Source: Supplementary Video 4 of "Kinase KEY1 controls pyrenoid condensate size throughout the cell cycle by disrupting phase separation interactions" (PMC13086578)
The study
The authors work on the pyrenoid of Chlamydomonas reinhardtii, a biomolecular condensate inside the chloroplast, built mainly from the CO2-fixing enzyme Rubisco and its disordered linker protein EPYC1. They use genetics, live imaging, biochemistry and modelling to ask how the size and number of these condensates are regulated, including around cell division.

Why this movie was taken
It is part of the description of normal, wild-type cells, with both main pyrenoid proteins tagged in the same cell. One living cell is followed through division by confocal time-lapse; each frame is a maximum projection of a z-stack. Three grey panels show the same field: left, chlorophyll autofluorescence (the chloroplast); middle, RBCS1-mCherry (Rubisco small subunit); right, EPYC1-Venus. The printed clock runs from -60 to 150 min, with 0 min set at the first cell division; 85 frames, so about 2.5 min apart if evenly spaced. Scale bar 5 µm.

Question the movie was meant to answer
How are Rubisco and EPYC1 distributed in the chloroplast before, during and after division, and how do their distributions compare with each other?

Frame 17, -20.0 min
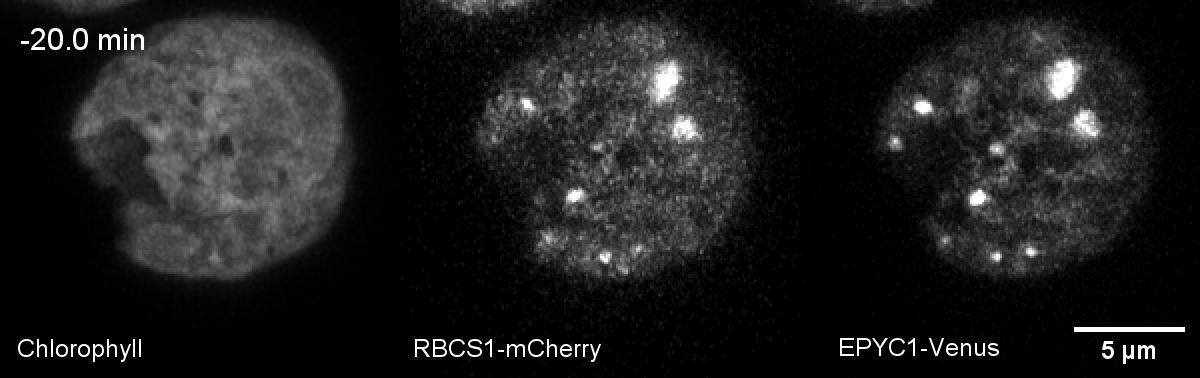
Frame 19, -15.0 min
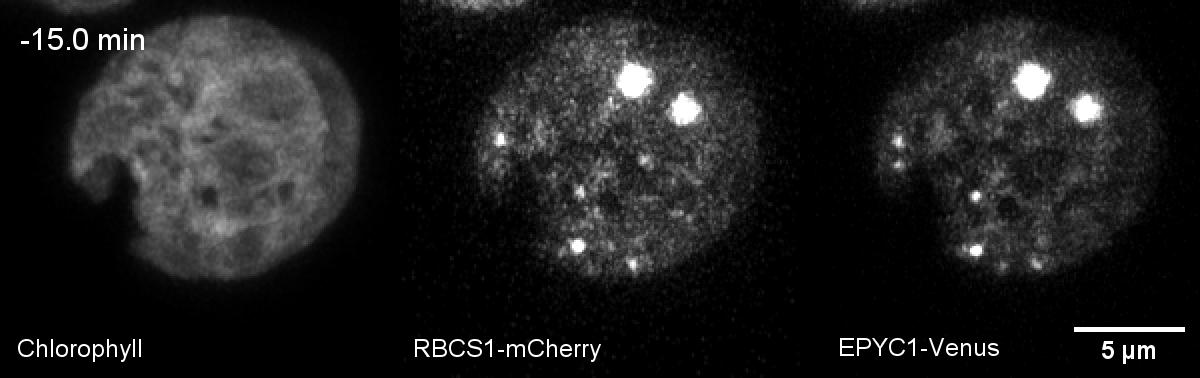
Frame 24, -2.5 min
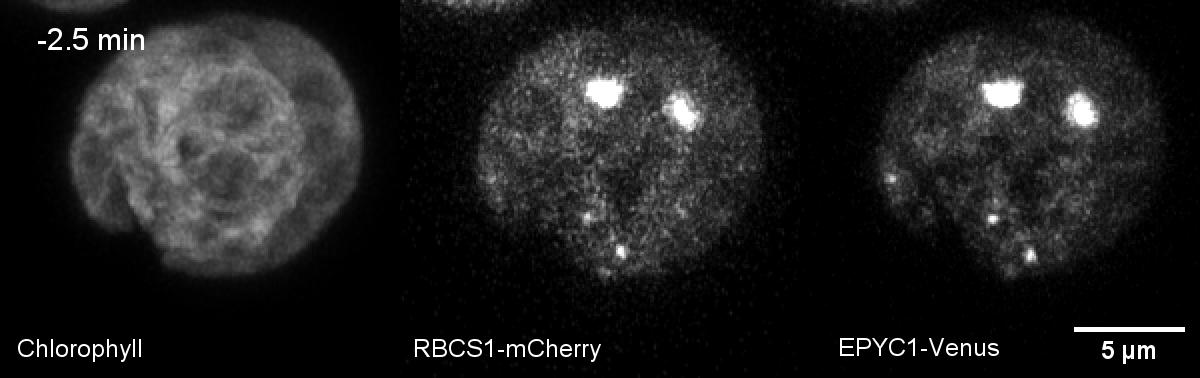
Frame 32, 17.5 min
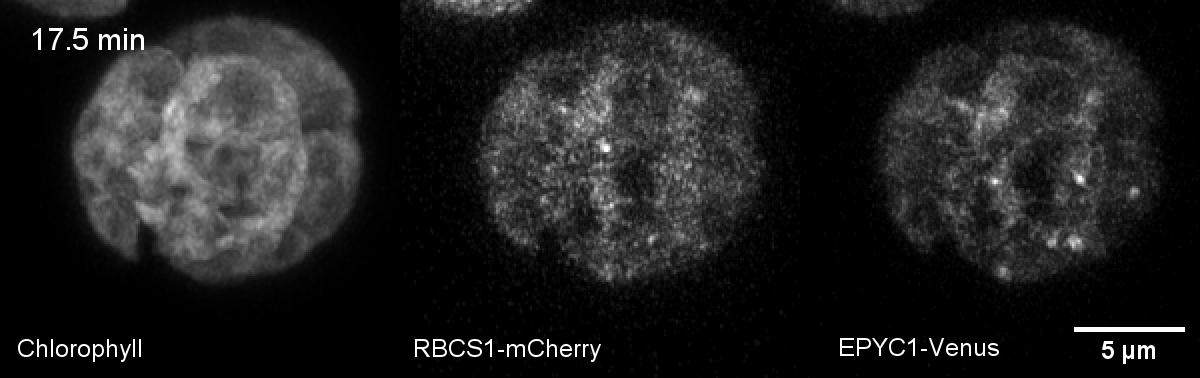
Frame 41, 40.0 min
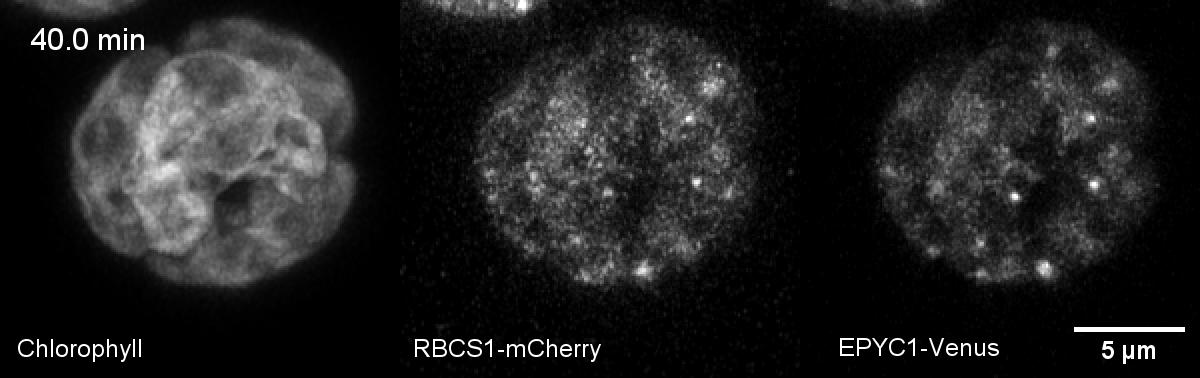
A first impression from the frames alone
Each recondensation has a different outcome: two large bodies, then small puncta that never mature, then many puncta that coarsen. Seen: the first recondensation gives two dominant bodies within about 5 min. The second gives a dozen or more small puncta that weaken from about 30 min without producing a large body. The third gives about thirty puncta that coarsen into a few large bodies within 10-15 min. Compartment size alone does not explain this, because the third round occurs in the most divided chloroplast yet coarsens well. Inference: the second window may be shorter or less supersaturated, as if cohesion were only partly restored before the next division signal. The final return to full cohesion may mark exit from cycling.

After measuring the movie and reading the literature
One dividing cell's middle pyrenoid reassembly stays small
In one algal cell that melted and re-formed its CO2-fixing condensate three times while dividing, the middle round made only small specks that faded within about half an hour, while the last round made seven large lasting bodies.

Tests that would settle the cause could not be run: phosphorylation per round, unclipped 3D concentrations, and blocking the third division. What follows is one cell plus limited comparison.

Seen. In this cell the pyrenoid dissolves and re-forms three times, with a different result each time. Round one gives two dominant bodies, near 1000 px within about 5 min. Round two gives up to 25 EPYC1 spots, none above about 330 px, gone after roughly 25 min. Round three gives 33-35 spots that coarsen within 10 min and leave seven lasting bodies. The EPYC1 share in condensates peaks at 0.19, 0.10 and 0.41, with the same order in Rubisco. The order holds at four thresholds. It is lost at a loose one that includes haze.

Inferred. The reader offered two causes, a shorter window or weaker drive. Round two is shorter at half height, 10-20 min against 22.5-25 for round one, so duration may contribute. But the other rounds produced large bodies 5-10 min after onset, so I favour weaker drive. Total EPYC1 was no lower than in round three, yet the dilute pool did not fall. The paper's model contains this state: at intermediate phosphorylation, small clusters do not coarsen. Its hourly blot cannot resolve rounds. The first round may also have been helped by a remnant near the old site.

Counts against a general rule. The stalled middle round is 1 of 1 three-round cell. The two other wild-type movies have only one between-division round. In both it ends without ripening to one body per daughter, but only Video 3's is clearly weak; Video 2's is nearly as large as its final peak. Among the Fig. 2c curves, the red cell regains its starting level between divisions. So neither round number nor 'between divisions' fixes the outcome.

The paper partly has this. Its text describes typically two cycles and uses this movie only for colocalisation. Yet the black curve in Fig. 2c shows three graded rises, about 0.012, 0.004 and 0.04, without comment. I could not decide whether it is this cell: span and a threshold-dependent volume proxy resemble it, the clock does not fit. Either way the pattern is already in a plotted curve.

Left as new is the separate measurement of the rounds, and the idea that leaving the division phase permits full ripening. CDKB1, which persists until all divisions end, makes such a signal plausible, but no link to KEY1 is shown. The number of divisions is itself likely rather than proved. The 2017 study of pyrenoid division could not be opened.

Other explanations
1. Shorter window in R2 (about 15% as main cause). For: half-height width 10-20 min against 22.5-25 in R1. Against: R1 and R3 are large within 5-10 min of onset.

2. R1 seeded by a remnant or scaffold of the old pyrenoid (about 35% as contributor to R1 versus R2). For: first R1 body about 20 px (0.9 µm) from the old site, where haze persists. Against as a full account: R3 starts from many sites and coarsens; R2 haze near the R1 site did not grow.

3. Division among more compartments (about 5%). Against: R3.

4. Bleaching, focus or display scaling (about 5%). Against: both channels agree; signal recovers in R3. A loose threshold does hide the effect.

5. Light stress or cell-specific variation (about 15%). For: one cell; round strengths vary widely between cells in Fig. 2c. Against: normal recovery in R3. Not excluded.

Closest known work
PMC13086578 (opened; nearest): same cycles, the many-small intermediate and the non-coarsening regime, and an uncommented three-step curve in Fig. 2c that may be this cell. Left as new: measuring the rounds separately and noting that a middle round dissolves without maturing.

PMC10473226 (review, opened): summarises Freeman Rosenzweig 2017: fission in most daughters, transient puncta, de novo ripening to one. In the passages read, nothing on outcome by round. PMC5603271, the id I tried for the 2017 paper, is not in the open collection; that paper is untested.

PMC9448001 (opened): CYCB1 and CDKB1 timing across multiple fission; no pyrenoid data in the passages read.

PMC12632510 (not opened): preprint of the source.

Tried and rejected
Rejected: fixed outcome by round number (Video 2's first round gives about 8-11 medium bodies, Video 3's none); lost material; compartment size.

Weakened: 'between-division rounds are always weaker' fails for Video 2 and the red curve; 'window length is irrelevant' is narrowed by half-height widths. Withdrawn: 'the black curve is probably another cell' is now unresolved.

Inconclusive: exact daughter count. Chlorophyll shows roughly seven to eight lobes and seven large bodies, so three divisions is likely, not proved. The printed 0 min falls late in R1, so placing each round between particular divisions is inference. RBCS1 low-threshold spot counts are noisy and were not used.

